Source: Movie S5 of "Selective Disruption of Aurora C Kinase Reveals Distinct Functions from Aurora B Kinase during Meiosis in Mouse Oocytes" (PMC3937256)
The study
The authors inject mouse oocytes with cRNA for altered forms of Aurora C kinase (AURKC), a possible catalytic subunit of the chromosomal passenger complex, and follow meiosis I in vitro to ask what AURKC does there compared with the related kinase AURKB.

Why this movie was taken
It is a wider view of the field used for Movie S3, showing neighbouring oocytes that contain different amounts of the mutant protein. Oocytes were co-injected with cRNA for AURKC-LA-GFP (leucine 93 changed to alanine in the ATP-binding pocket; green, brightness reports the amount of mutant protein) and histone H2B-mCherry (red, chromosomes). Colours are overlaid on bright field; single panel, 20x objective. Two whole oocytes are in view, with part of another at the top edge. One acquisition every 20 min; no clock is printed. The Movie S3 caption says imaging began at nuclear envelope breakdown, while the methods say acquisition started earlier, at the germinal vesicle stage, so the exact start is unsure. Scale bar 50 µm.

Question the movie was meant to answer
How does each oocyte proceed through meiosis I, and does this relate to how much mutant protein it expresses?

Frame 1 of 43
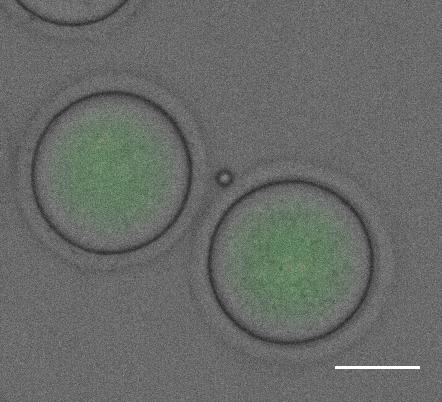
Each of these cells is a mouse oocyte inside its zona pellucida, the faint outer halo, about to divide very unequally. In normal meiosis I, the nuclear envelope breaks down, the paired homologous chromosomes (bivalents) condense, and a spindle assembles around them and moves to the cortex. Once the bivalents are correctly attached, the spindle checkpoint is satisfied, APC/C triggers cohesin cleavage, and one set of homologs leaves in a small polar body, roughly 7 to 11 hours after envelope breakdown (7 to 9 hours in one imaging study, PMC6168559). The chromosomal passenger complex, with AURKB or AURKC as its kinase, destabilises wrong kinetochore attachments and also supports checkpoint signalling and cytokinesis. AURKC-LA, altered in the ATP pocket, probably competes with the endogenous kinase for complex partners, so its dose should matter.

Both whole oocytes are still undivided: round, with no polar body. AURKC-LA-GFP is already translated and spread through the cytoplasm at similar levels, about a tenth higher in one cell, without visible enrichment on chromosomes; its fading toward the edge partly reflects the thinner cell there. H2B-mCherry gives only faint specks near the centre of that slightly brighter oocyte, and less in its neighbour. No germinal vesicle or nucleolus is evident. Movie S3 follows the brighter oocyte from four acquisitions earlier, and its clock would read 2 h 20 min here, so envelope breakdown has probably already passed, by an hour or two. Too little of the third oocyte is visible to judge its expression.

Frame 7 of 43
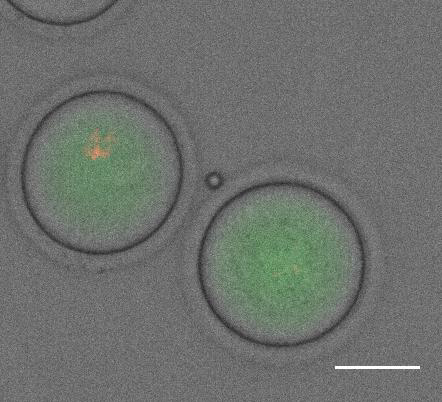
The less bright oocyte has brought its chromosomes together, as expected early in prometaphase I, when microtubules nucleated around the bivalents gather them while a spindle forms. Its H2B-mCherry first shows as scattered specks over about 22 µm, draws within one or two acquisitions into a compact off-centre mass, then by now loosens, with a few chromosomes set apart from the main group. The loosening could be bivalents being pushed outward as the spindle builds, or the cluster turning or shifting focus. The paper's other AURKC-LA oocyte (Movie S2) also gathers its chromosomes and then loosens them at about this stage, which favours a real rearrangement. By the Movie S3 clock the scatter falls at about 3 h, so it is probably early prometaphase rather than chromatin at envelope breakdown.

AURKC-LA-GFP now separates the two cells: the brighter oocyte keeps translating its cRNA and gains about half, while its neighbour gains only about a fifth, so their doses are no longer similar. The brighter oocyte shows only two small H2B specks near its centre that drop out with focus, so its chromosomes are probably mostly outside this plane or weakly labelled. Neither cell has divided, which is normal this early and says nothing yet about the mutant's effect.

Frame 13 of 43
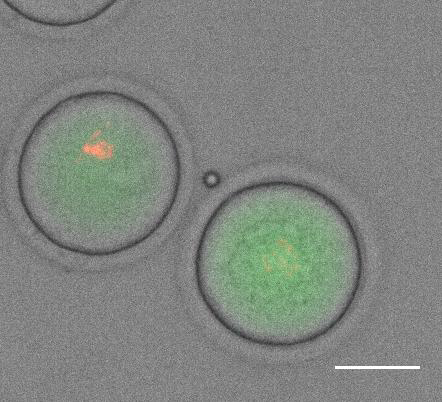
The two oocytes are now organising their chromosomes differently, though both are still in a prometaphase-like state. In the dimmer oocyte, most bivalents have drawn into a dense, off-centre H2B-mCherry mass, with a few still trailing toward the nearer cortex. Microtubules are probably congressing the bivalents on a forming spindle, with the stragglers not yet properly attached or aligned.

The brighter oocyte now shows more chromosomes, as loose specks in a rough ring about 20 µm across near the cell centre. This supports the earlier guess that they were out of plane or weakly labelled; continued H2B-mCherry translation may also help. The ring could be bivalents on the surface of a young spindle, as in normal mouse oocytes, or a failure to congress because excess AURKC-LA disturbs attachment correction. The paper's control oocyte (Movie S1) has one compact plate by about 6 h on its clock, and the clock here would read 6 h 20 min, so both cells may be late to align; a plate seen face-on could also look like a ring. One cell per dose cannot separate these.

AURKC-LA-GFP remains cytoplasmic and continues to rise in the brighter oocyte, by about another third, while the dimmer cell has levelled off, so the difference is now about 1.8-fold. Neither oocyte has divided, still unremarkable about four hours into the movie.

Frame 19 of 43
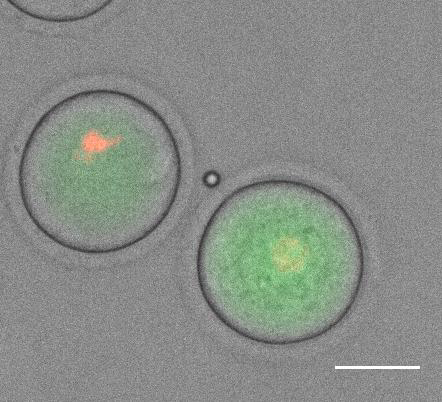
The dimmer oocyte keeps its bivalents in one off-centre mass but does not settle them into a clean plate. The stragglers that pointed toward the nearer cortex merge into the mass or leave focus, and the mass becomes most compact about 80 minutes into this interval. H2B-mCherry then extends to one side, with loose specks on the inward side. Microtubules are probably still capturing, releasing and moving bivalents, although rotation of the spindle could also expose different edges. Any approach to the cortex is only a few micrometres, too little to call spindle migration.

The brighter oocyte shows a fuller, rounded chromosome cluster, still about 20 µm across. The cluster alternates between separate specks and a filled disc as focus changes, so real tightening is unproven. It could be a face-on plate or unaligned bivalents around a spindle.

AURKC-LA-GFP remains cytoplasmic and unequal. Neither oocyte has divided at about six hours, which is still within normal timing.

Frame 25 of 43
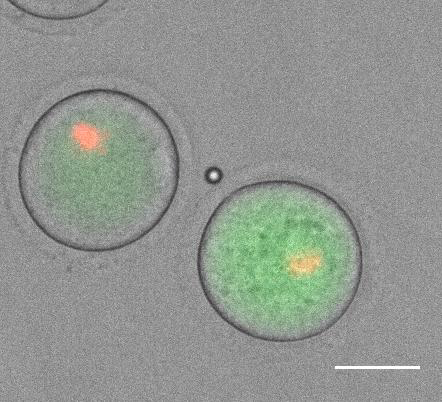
The brighter oocyte now holds its chromosomes in a compact bar that has moved toward the nearer cortex. Its H2B-mCherry stays a round cluster, at times an open ring, for over an hour, then narrows within about 40 to 60 minutes to roughly 19 by 13 µm and shifts about 10 µm. The bivalents may have congressed late, or a ring or plate seen face-on may have turned edge-on as the spindle rotated; either weakens the idea that high AURKC-LA simply leaves them scattered. If congression is late, it is hours behind the control oocyte of Movie S1. The shift suggests the spindle is beginning to migrate.

The dimmer oocyte keeps rearranging its bivalents: the mass opens into two lobes midway, then closes again within about 40 minutes. That reversal argues against anaphase. The mass ends about 5 µm nearer the cortex, with a few chromosomes still on its inward side.

AURKC-LA-GFP stays cytoplasmic, now about 2.5-fold higher in the brighter cell. Neither oocyte has extruded a polar body at eight hours. The Movie S3 clock would read 10 h 20 min, and polar bodies have been timed at 7 to 9 hours after envelope breakdown (PMC6168559), so both cells are probably near or past the usual time rather than at its start.

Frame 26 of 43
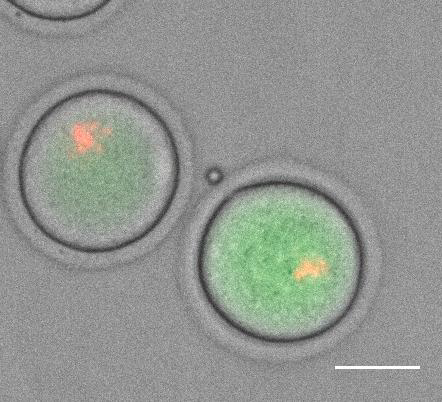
Both oocytes are still holding undivided chromosomes about 8 h 20 min into the movie, with no sign of anaphase. In the dimmer one, bivalents still lie outside the main mass: H2B-mCherry now shows several specks on its inward side and around its edges, where it looked smoother 20 minutes ago. Unstable attachments may be letting bivalents move out again, but focus alternates between acquisitions, and similar stragglers were present 40 minutes ago at matching focus, so they were probably there throughout and are simply better resolved.

The brighter oocyte keeps its chromosomes in one bar about 20 µm long, now more ragged and a few micrometres nearer the cortex, a small step that fits continued movement. The bar points roughly toward that cortex. If it is a plate seen edge-on, its spindle would lie along the cortex, whereas mouse spindles usually migrate pole-first (PMC6168559), so true pole-led migration is less certain than I suggested.

AURKC-LA-GFP levels remain unequal. A missing polar body is becoming late for both cells, though the time of envelope breakdown is not known well enough to call a firm delay.

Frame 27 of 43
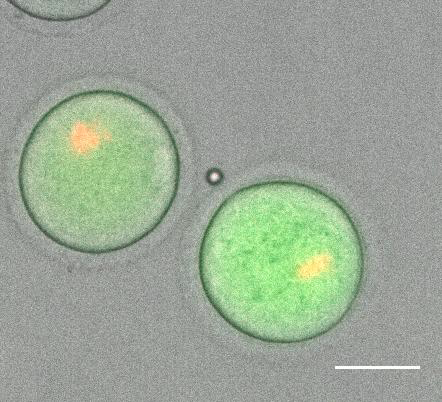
The brighter oocyte probably has its bivalents gathered on one plate, with homologs still joined. H2B-mCherry that looked ragged 20 minutes ago is now a smooth, single bar about 20 by 11 µm, with no gap or second mass that would mark anaphase. The bar has tilted by about 12 degrees, so the spindle may be starting to turn, but its centre moved only about 2 µm, too little to confirm migration.

The dimmer oocyte's main mass also looks smoother, with a few chromosomes still on its inward side. Focus has returned to the level of 40 minutes ago, when the mass looked equally smooth, so this is mostly optical and says little about whether unstable attachments are releasing bivalents.

AURKC-LA-GFP appears to step up by nearly the same amount in both oocytes within this one acquisition, while the background tint also changes. That is a change of imaging or display setting rather than new translation; their unequal dose persists. Neither oocyte has a polar body at about 8 h 40 min.

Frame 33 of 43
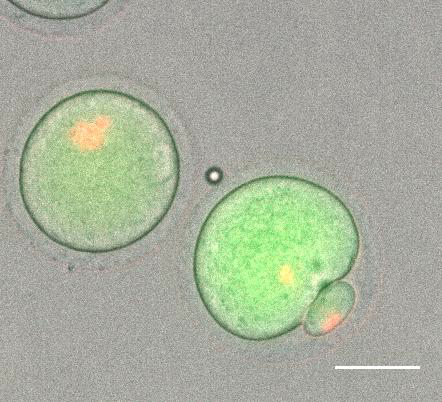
The more strongly expressing oocyte has satisfied or bypassed its spindle checkpoint and completed anaphase I, so its AURKC-LA dose does not prevent division. Before dividing, its bar turns by about 35 degrees over an hour, so a plate that pointed at the cortex comes to lie more nearly along it. If the bar is an edge-on plate, the spindle has swung from lying nearly along the cortex to pointing about 20 degrees off perpendicular, before anaphase. H2B-mCherry stays one mass until about 9 h 40 min, then forms two masses about 15 µm apart by 10 h, with no lagging chromosome resolved. Cohesin cleavage has presumably freed the homologs. The sets separate roughly across the bar, but obliquely to the cortex; the outer set then moves out as a furrow pinches off a polar body within 40 minutes, leaving the sets nearly 40 µm apart. The polar body is about 0.3 of the oocyte's diameter, not clearly oversized. Cytoplasmic bodies beside the separating sets are dark in bright field, so AURKC-LA-GFP at the midzone is not shown.

The dimmer oocyte keeps one mass that elongates and then shortens again, so its bivalents probably remain unaligned. It is undivided at 10 h 40 min, about 13 h on the Movie S3 clock, already late. Even the dividing cell is late: Aurkc-null oocytes can likewise extrude with delay or arrest (PMC4542505). This pair argues against harm rising simply with dose, but one cell per dose is weak evidence.

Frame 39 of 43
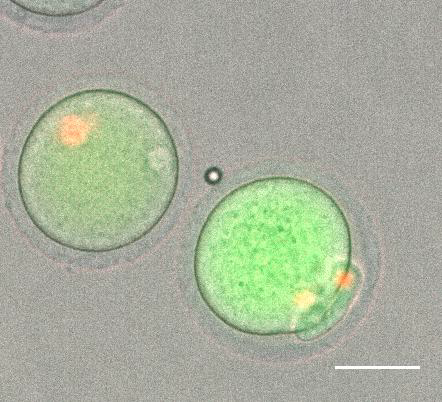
The brighter oocyte has left meiosis I and appears to be passing into meiosis II without an interphase: its retained H2B-mCherry stays compact, with no sign of a re-formed nucleus. The oocyte rounds up as the furrow relaxes, and its chromosomes move more than 10 µm further from the cell centre, toward the cortex near the polar body, probably as a second spindle forms there. The polar body flattens and shifts along the oocyte, while its chromatin ends nearest the oocyte's edge. It now overlaps the oocyte, but a boundary remains, so I read this as rolling beneath the zona rather than resorption, without proof that cytokinesis has sealed.

The dimmer oocyte still has not divided at 12 h 40 min, about 15 h on the Movie S3 clock. Its chromosomes spread into lobes for over an hour, then gather again about 5 µm nearer the cortex, never separating into two sets. This is well past the usual time for a polar body, so it looks like meiosis I arrest or a long delay, probably sustained by the checkpoint sensing unstable attachments, although no checkpoint marker shows that.

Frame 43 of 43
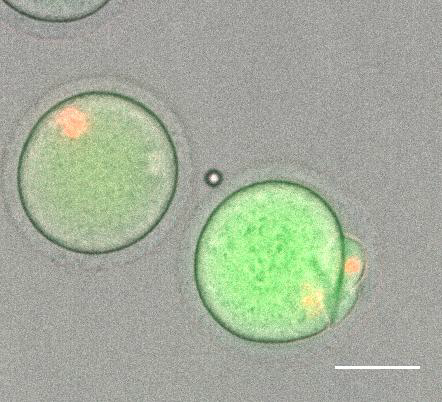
The more strongly expressing oocyte is probably building a meiosis II spindle. Its retained chromosomes, compact at 12 h 40 min, loosen over the next hour into a ragged cluster roughly 15 to 19 µm across, as expected when microtubules push sister-chromatid pairs apart in prometaphase II. The tail they briefly show overlaps the polar body's edge, so I would not call it a stray chromosome. The polar body slides about 10 µm further round the oocyte and now overlaps it less, its chromatin a single small mass outside a clear boundary; this supports rolling rather than resorption. It has now lasted over three hours, whereas the AURKC-DN oocyte of Movie S4 draws its polar body back in.

The weaker expresser ends undivided at 14 h. Its bivalents stay in one lobed mass, which gains another 4 to 5 µm toward the cortex, so its spindle can probably migrate slowly without triggering anaphase. This strengthens the case for meiosis I arrest.

Higher AURKC-LA-GFP thus accompanied division here and lower did not, the reverse of simple dose-dependent inhibition. A later start is a poor explanation, since the weaker expresser had gathered its chromosomes within the first hour or so and then waited more than 12 hours. Oocyte quality remains possible, and two cells cannot decide.

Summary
In meiosis I, microtubules gather and align bivalents. The spindle checkpoint restrains APC/C until attachments are satisfactory, then homologs separate and a small polar body forms. AURKC-LA probably displaces endogenous AURKC from the chromosomal passenger complex, which corrects attachments; it is reported to spare AURKB (PMC4542505).

Both oocytes start undivided with similar AURKC-LA-GFP, but one keeps translating it while the other levels off, so by 8 h they differ about 2.5-fold. The brighter oocyte's chromosomes form a loose ring or cluster at 4 to 6 h and a compact bar moving toward the cortex by 8 h. The bar turns before anaphase, and the chromosomes form two masses between 9 h 40 min and 10 h. A polar body is evident at 10 h 40 min. The retained chromosomes stay compact at 12 h 40 min, then loosen by 14 h, probably as a meiosis II spindle forms.

The dimmer oocyte gathers its bivalents early but repeatedly reshapes the mass, with stragglers, and never separates it. The mass drifts toward the cortex and the cell ends undivided at 14 h.

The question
The movie answers this partly. It shows the outcomes clearly: the higher expresser completes anaphase I and forms a polar body (frames 30 to 33), then probably enters meiosis II (frames 39 to 43). The lower expresser remains in a meiosis I-like state through frame 43. Their unequal AURKC-LA-GFP is plain from frame 7 onward. Movie S3 shows the higher expresser with a clock, which would read about 12 h at its anaphase and 16 h 20 min at the end here. Division is therefore probably late and the other cell arrested or greatly delayed. Aurkc-null oocytes also either arrest or divide late (PMC4542505), so both fates could follow from lost AURKC function.

The order is the reverse of simple dose-dependent inhibition. Abundant mutant protein might weaken the checkpoint and let anaphase proceed, but AURKC-LA reportedly leaves BUB1 localization intact, unlike AURKC-DN, which also blocks AURKB (PMC4542505). There are only two cells, no control in this field and no checkpoint marker, so whether dose caused the difference remains open.

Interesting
1. The dimmer oocyte's chromosomes move from about 14 to 32 µm from the cell centre without anaphase. Movie S2's AURKC-LA oocyte does much the same. Actin-driven spindle migration may continue while the checkpoint holds APC/C inactive. The movement is fairly certain, its mechanism is not. Image tubulin and actin with a securin or cyclin B1 reporter, then add an MPS1 inhibitor: prompt anaphase would support checkpoint arrest.

2. The brighter oocyte's chromosome bar turns nearly 50 degrees in the 100 minutes before anaphase, and the sets then separate obliquely to the cortex, yet the polar body is only about 0.3 of the oocyte's diameter. Movement of the outer set after anaphase onset may rescue asymmetry from a tilted spindle, as reported for normal oocytes (PMC6168559). I am confident of the bar's rotation and moderately of the spindle's. Compare spindle angle and polar body volume in 3D with wild-type AURKC and H2B-only controls.

3. The polar body of the AURKC-LA oocyte persists for over three hours, while the AURKC-DN oocyte of Movie S4 draws its protrusion back in and keeps one chromatin mass. AURKB left in the passenger complex may support cytokinesis when AURKC is disabled. The persistence is certain, the cause is not. Image AURKB, INCENP and the midbody at anaphase in both mutants, and test whether AURKB inhibition makes the AURKC-LA polar body retract.

